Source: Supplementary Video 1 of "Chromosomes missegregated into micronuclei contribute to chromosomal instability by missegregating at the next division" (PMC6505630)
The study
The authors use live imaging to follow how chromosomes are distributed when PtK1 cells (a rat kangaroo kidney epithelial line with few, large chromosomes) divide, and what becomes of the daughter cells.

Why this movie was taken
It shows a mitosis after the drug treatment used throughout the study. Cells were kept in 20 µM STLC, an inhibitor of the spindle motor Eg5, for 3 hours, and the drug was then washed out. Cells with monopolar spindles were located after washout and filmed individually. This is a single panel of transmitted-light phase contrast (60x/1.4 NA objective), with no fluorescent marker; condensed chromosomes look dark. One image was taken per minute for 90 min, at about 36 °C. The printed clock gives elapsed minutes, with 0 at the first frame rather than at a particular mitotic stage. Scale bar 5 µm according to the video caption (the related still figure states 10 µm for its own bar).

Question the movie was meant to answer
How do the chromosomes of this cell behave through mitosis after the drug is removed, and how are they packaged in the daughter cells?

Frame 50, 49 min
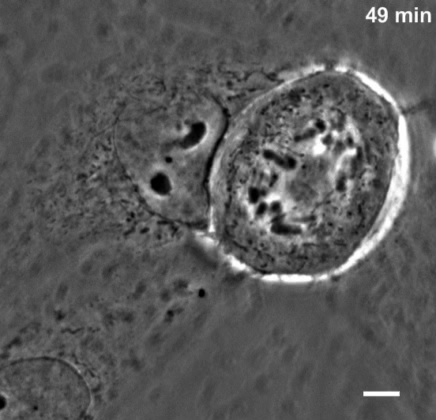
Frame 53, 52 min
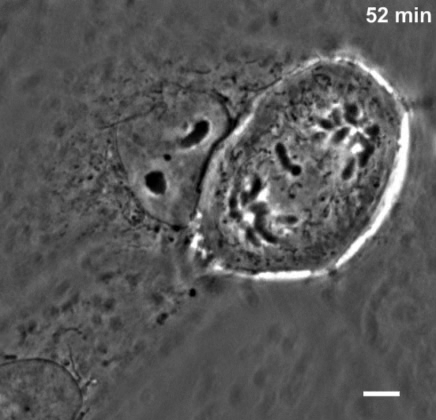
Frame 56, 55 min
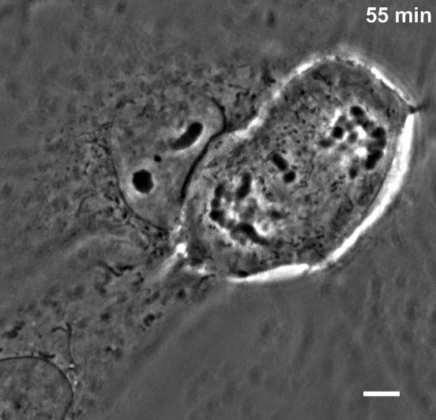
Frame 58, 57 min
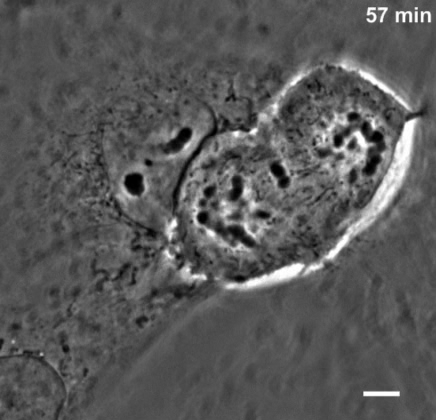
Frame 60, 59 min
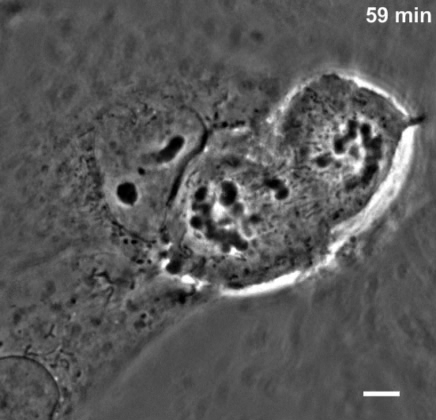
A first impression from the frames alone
One lagging chromosome apparently takes a full path from midzone stall to a separate rimmed micronucleus. Seen: a single dark rod-and-knob chromosome stalls between the sets (frames 49-58), ends up on one side of the cleft (60-65), fades (67-76), and a separate rimmed patch with a dark core lies on the furrow side of the main nucleus by 82-91. Known: merotelic laggards are common after Eg5-inhibitor washout and can form micronuclei. Inferred: the patch is the laggard, because tracking breaks at about frames 72-79. The laggard lies clearly to one side of the cleft before the neck closes, so furrow position may decide which daughter receives it. The movie cannot show whether this is its correct daughter.

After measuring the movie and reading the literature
A straggling chromosome ends in its own nucleus
In the one cell filmed, a chromosome left behind during division ends up on one side of the closing cleft and very probably becomes a small separate nucleus in that daughter, which is what the authors made the movie to show.

The decisive tests cannot be run: this movie has no DNA, envelope or centromere marker and only one plane. The one identity test available, tracking across the gap, did not discriminate.

A chromosome held by both spindle poles can stall between the separating sets. If still apart when nuclei reform, it gets its own envelope, a micronucleus. The first reader described this sequence in one cell after washout of an Eg5 inhibitor.

The observation holds in 1 of 1 cell. One dark rod with a knobbed end stays behind while the sets move from 12.5 to about 20 µm apart in frames 50-55, at the caption's scale. The furrow cuts in mainly from above, and by eye its tip meets the laggard at about frames 61-63, on the neighbour side. The laggard fades and is uncertain at about 72-77. From about 79 a dark patch can be followed, and by frame 91 it is a curved core inside a thin rim, separate in this plane from the main nucleus.

Three measurements do not help the link. All 40 random starts of the tracker end at the same patch, some scoring higher than the laggard. Some control spots are darker than the patch core, and the mean radial profile shows no rim. Identity is inferred from place, side and the lack of another candidate.

That furrow position decides the daughter is not well supported. The laggard starts near midway (0.50, on unequal thresholded sets) and is at 0.42-0.43 by frames 54-55, before contact. The furrow may only have sealed an existing bias. This is one cell without an error estimate. The cause is untested.

None of the five other movies opened shows a first division after washout. Two second-division movies give a micronucleus in one daughter, s008 shows a photoactivated laggard kept by one daughter, s009 shows furrow regression, and the control s006 shows no laggard.

The paper reports the finding. Figure 1A is this cell, with arrows on laggard and micronucleus, and the caption states the result. None of 59 first-time laggards was trapped; they were displaced to one side of the furrow and formed micronuclei, as described before. The box in the 90-minute panel looks misplaced. Human-cell papers also link unresolved laggards to micronuclei.

Verdict: a real event, but it is the movie's stated purpose. What is left as new is one position trace.

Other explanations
1. Patch is something else (vacuole, cytoplasmic cluster, lobe of the main nucleus) and the laggard joined the main nucleus: about 7%. For: gap at 72-77; non-discriminating tracker; control spots as dark; no rim in the mean profile; similar nuclear lobes nearby. Against: separate rimmed body at 91.
2. Acentric fragment rather than whole chromosome: about 5%, compatible with a micronucleus. For: no centromere marker. Against: 5.5-6.5 µm long at the caption scale; STLC limited to 3 h to avoid DNA damage.
3. Both sister chromatids lag together: about 10%, compatible with the best explanation. For: rod-and-knob shape, split at frame 56. Against: looks like one body; the paper calls co-segregation rare for first-time laggards.
4. Furrow position alone chooses the daughter: about 25%. For: laggard meets the furrow tip and moves inward with it. Against: offset before contact, in one cell.
5. Focus or display artefact producing the laggard: below 1%.

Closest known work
Nearest: PMC6505630 (opened; the source): same cell, same event, same conclusion, and 59 first-time laggards displaced to one side of the furrow. Left as new: only a position trace of one laggard and a hint of bias before furrow contact.
PMC8629432 (opened, passages): human cells; uncorrected lazy kinetochores raise micronucleus rates, even when the chromosome ultimately moves toward the correct daughter. Differs: 3D kinetochore tracking in early anaphase.
PMC5966435 (opened, passages): a merotelic chromosome stuck mid-spindle under balanced forces forms a micronucleus even if finally segregated. Differs: human cells, kinetochore occupancy.
Not opened: PMC6679434 and PMC6051344 (abstracts), micronuclei at later mitoses; PMC8668953, commentary on PMC8629432. Cimini 2003 and 2004, seen only in a reference list, may already cover the spindle bias; not read.

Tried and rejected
- Path tracking across frames 72-77: 40 of 40 random starts reach the same end, so not used as proof; the path also departs from the eye at 71-74.
- Core darkness as a test for chromatin: control spots can be darker, and the control area may have included the midbody or the other nucleus.
- Mean radial profile as a test for a rim: no dark rim appears; averaging over an uneven outline could hide one.
- Furrow position as sole chooser: weakened by the earlier offset, not excluded.
- Other movies as replicates of the first-division event: rejected, none shows it.
- Correction to my first version: it swapped two file names; s008 is the photoactivated laggard and s009 the furrow regression.
- No tool calls remained for further tests.

